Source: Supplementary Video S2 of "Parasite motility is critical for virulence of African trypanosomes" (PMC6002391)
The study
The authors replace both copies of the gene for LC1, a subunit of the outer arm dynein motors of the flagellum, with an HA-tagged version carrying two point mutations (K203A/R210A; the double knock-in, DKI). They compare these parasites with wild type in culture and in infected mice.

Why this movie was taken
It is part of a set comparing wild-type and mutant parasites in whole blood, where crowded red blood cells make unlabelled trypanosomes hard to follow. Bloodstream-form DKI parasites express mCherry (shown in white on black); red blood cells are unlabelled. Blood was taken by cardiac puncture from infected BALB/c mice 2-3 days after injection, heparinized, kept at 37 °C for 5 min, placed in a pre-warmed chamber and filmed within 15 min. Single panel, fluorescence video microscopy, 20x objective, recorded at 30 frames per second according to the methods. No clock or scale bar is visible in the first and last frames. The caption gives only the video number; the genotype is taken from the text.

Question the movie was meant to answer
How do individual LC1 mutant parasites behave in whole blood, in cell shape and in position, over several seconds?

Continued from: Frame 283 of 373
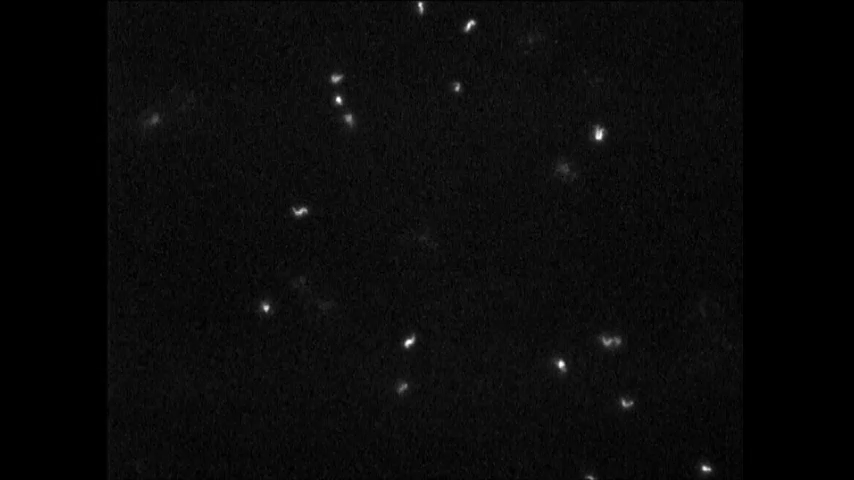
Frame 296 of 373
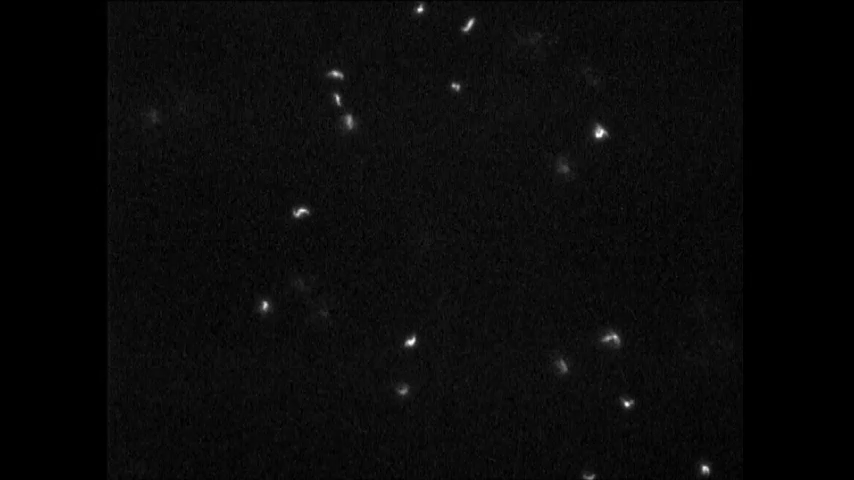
The mutant axonemes keep inverting bends in stages, and trackable parasites again remain within a body length over about 0.43 s. The clearest case is the upper body of the larger figure: it holds a shallow U for about 0.13 s, then one arm rises into an L, the cell straightens along a diagonal, and it becomes an arch within another 0.23 s or so. Because one arm leads, dynein activity probably switches sides at different times along the flagellum, though rolling could contribute. Its two neighbours reshape differently across open gaps, still favouring separate cells.

Left of centre, a zigzag compacts, flattens and returns as an S with its right half arched. The upper-right hairpin opens through a V into a shallow arch, then closes again, while the compact cell below centre changes little. The cell beside the former W-shaped parasite dims and blurs, probably by tilting or moving deeper, so small shifts in depth remain unmeasured.

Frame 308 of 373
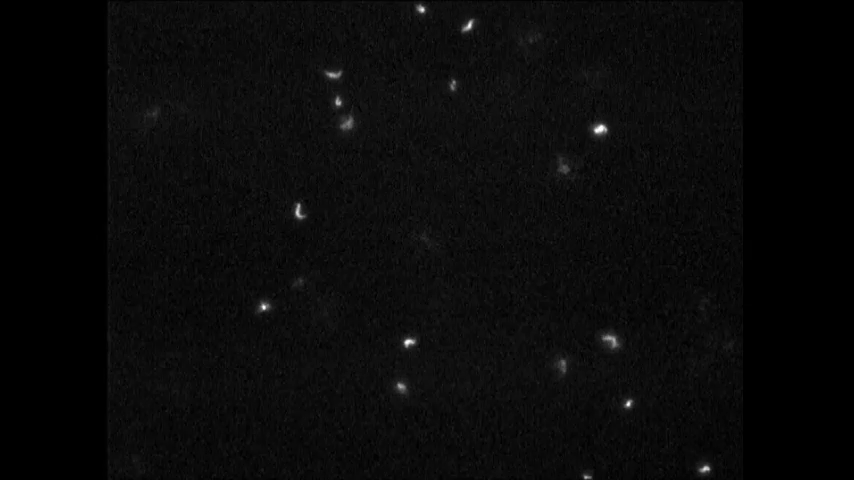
The mutant axoneme can probably move a bend along the body without moving the cell. Left of centre, the S-shaped parasite folds into a V within about 0.13 s, rounds into a U, then becomes an upright L by 0.4 s. As one arm lengthens, the other shortens, so the bend appears to slide toward the shortening end. Sequential dynein sliding along the flagellum would do this, though tilting could foreshorten an arm, and without an identified flagellar tip the wave's direction remains unknown.

The upper body of the larger figure goes from arch through a flat, then wavy form to a shallow U in about 0.33 s, another staged reversal. The upper-right hairpin briefly shows three projections before compacting again; a self-crossing fold is likely, but a dividing cell would look similar. Trackable parasites again stay within a body length, so even bends that probably propagate yield little net travel here.

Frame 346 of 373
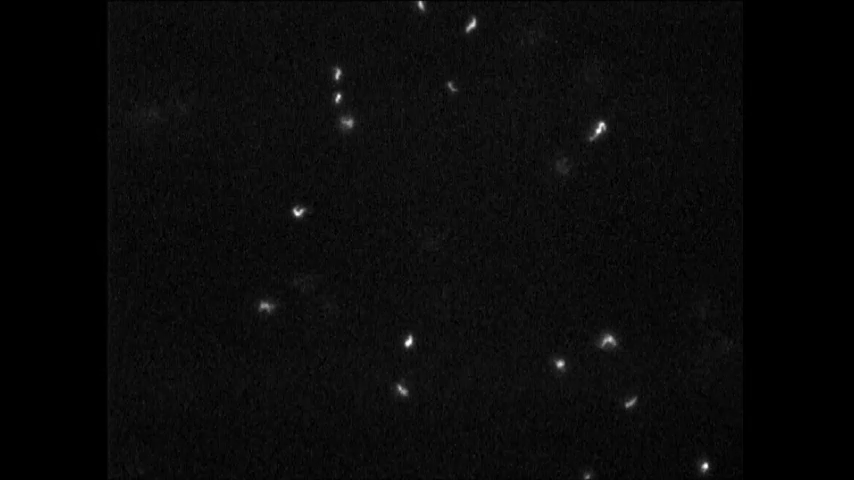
The mutant axonemes keep reshaping the cells, mostly without carrying them away. Over about 1.27 s, the longest interval so far, trackable parasites again shift by less than a body length. Over roughly 9.5 s most recognisable cells have stayed near their sites, which makes a propulsion defect more convincing than any single interval could, though red-cell crowding and the missing wild type limit the claim. Three do not fit: the cell at the lower edge has crept sideways by about two body lengths, the larger figure's upper body has moved off by nearly one and a half, and a hazy cell at far left has drifted more than one before fading, probably out of focal depth.

The former W-shaped parasite, hooked near one end, arches, flattens and arches again at mid-body, so its bends relax and re-form more than once. Its hazy neighbour sharpens into a compact spot, so its earlier dimming was reversible, probably through tilt or depth.

The upper-right parasite stays compact for about 0.63 s, then opens within 0.2 s and ends as a long body hooked at one end, favouring self-crossing over division. The larger figure's upper body folds from crosswise to upright, while gaps persist.

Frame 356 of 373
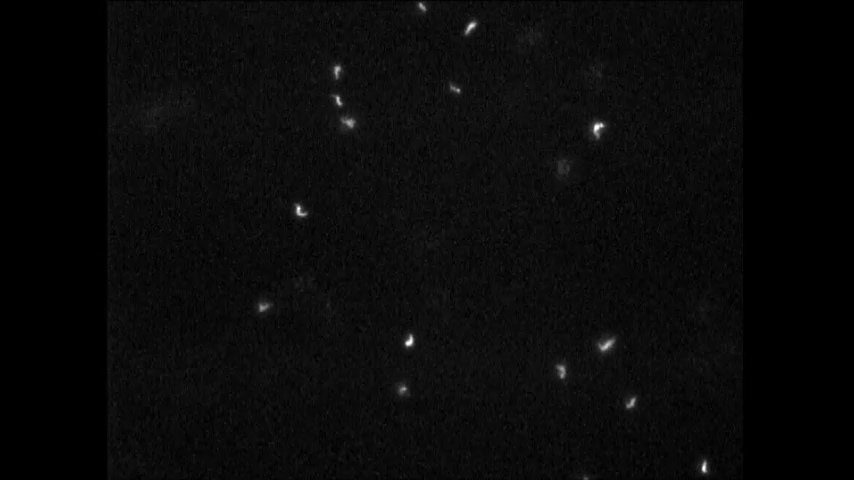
The mutant axonemes still invert bends in stages without moving the cells; over about 0.33 s, trackable parasites again stay within a body length. The former W-shaped parasite carries its mid-body arch into a zigzag within about 0.1 s, becomes S-shaped by 0.17 s, and flattens into a shallow tick of opposite curvature by the end. Opposed bends thus coexist midway, as expected if dynein activity switches sides at different times along the flagellum, though rolling could contribute and the wave's direction is still unknown.

The upper-right parasite loses its hook and is nearly straight by about 0.1 s, then shortens and hooks again at its upper end. This rapid relaxation and renewed bending fits active sliding working against an elastic axoneme, with tilting partly responsible for the shortening. The compact spot beside the former W-shaped cell lengthens into a bent body, so that compaction was also reversible.

In the larger figure, the upper and middle parts briefly align, but their gap persists, still favouring neighbours.

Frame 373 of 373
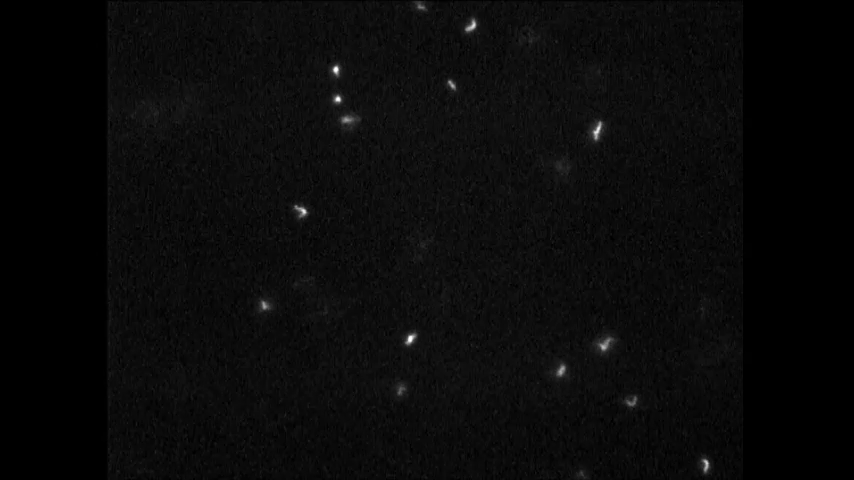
The mutant axonemes are still bending at the end of the movie: over about 0.57 s, trackable parasites shift by less than a body length. The former W-shaped parasite goes from a tick through a shallow bowl by 0.2 s, takes on an S by 0.3 s, and returns to a tick-like form. Opposed bends thus arise and relax within one body, which fits dynein activity staggered along the flagellum, though rolling could contribute. Left of centre, an L inverts to an arch within 0.2 s, then kinks.

In the larger figure, the upper and middle parts end as bright spots, probably folded or end-on; the middle part compacts first and stays so, again favouring neighbours.

Over roughly 10.4 s, most of these DKI cells therefore keep reshaping and end well within a body length of where they began. The lower-edge cell, by about two body lengths, and the larger figure's upper body, by about one and a half, are the clear exceptions. The mutation probably leaves bending intact but impairs its conversion into thrust; wave direction, red-cell crowding and the missing wild type limit that inference.

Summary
Each mCherry-filled DKI trypanosome carries a flagellum attached along its body, so dynein-driven sliding of the axoneme's doublets bends the whole cell. From frame 61 to 373, about 10.4 s at the stated rate, the mutants bend, fold and straighten repeatedly, some inverting curvature in under 0.1 s. S and zigzag shapes, as in the cell left of centre at frame 283 (7.4 s after the first blood frame), show opposed bends sharing one body. Tight folds reopen: the upper-right cell is U-shaped at 2.5 s, a hairpin at 7.4 s and nearly straight at 10.4 s.

Most trackable cells end within about 0.6 body lengths of where they began. Three move farther: a parasite at the lower edge shifts by roughly two body lengths, the upper member of the larger figure by about one and a half, and a hazy cell at far left by a little over one before fading. Bending therefore persists while most cells make little progress, probably because bends are poorly organised into thrust.

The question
In whole blood, individual DKI cells keep changing shape while most hold their position to within a body length for 10.4 s. Frames 61, 136, 222, 283 and 373 show the same cells reshaped at nearly the same sites. The lower-edge parasite is the clearest exception, travelling at roughly 0.2 body lengths per second, whether by weak swimming or local drift. In other work, wild-type cells in mouse blood swam at about 30 µm per second, nearly all persistently [PMC3499580].

The movie answers the descriptive question clearly for in-focus cells. It only partly answers whether the mutation causes the poor travel. No wild type shares this field; in two companion films of the study (S4 and S5), probably the comparison but with no genotype marked, cells shift nearly twice as far, in body lengths, over 2 s. Red-cell crowding may contribute, depth is unmeasured, and neither the flagellar tip nor wave direction can be identified. Wild-type beats near 18 Hz would be undersampled at 30 frames per second, and wild-type rolling at about 2.8 turns per second could itself flip a curved outline [PMC3499580].

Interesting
1. The lower-edge parasite shifts in one direction across frames 61-373 while several nearby cells do not, so field-wide flow is unlikely. It may retain weak propulsion or be carried by shifting red cells. The sideways displacement is clear, though the field edge cuts off part of the cell; the cause is uncertain. Longer three-dimensional tracking alongside immotile mCherry cells or beads would separate them.

2. The upper and middle parts of the larger figure stay close for about 4.8 s, with centres usually less than a body length apart. They part to about 1.3 body lengths within the next 0.8 s, then separate slowly to about 1.7. Late-division daughters could be pulling apart, or one neighbour drifting away. The widening is clear, but I have low confidence in division. Membrane, DNA and flagellar markers would reveal any link, and timing abscission in wild type and DKI would test for delay.

3. Bend reversals alternate with pauses: in the compact cell below centre, successive arches begin about 0.9, 0.37 and 0.6 s apart. Along the upper-right cell (frames 236-257), bends appear to run from the upper toward the lower end while the cell stays put. Dynein switching may be irregular, and bends may propagate without yielding thrust. Confidence is low to moderate, since rolling and undersampling could mimic this. High-speed imaging with a labelled flagellar tip, in both genotypes, would test it.

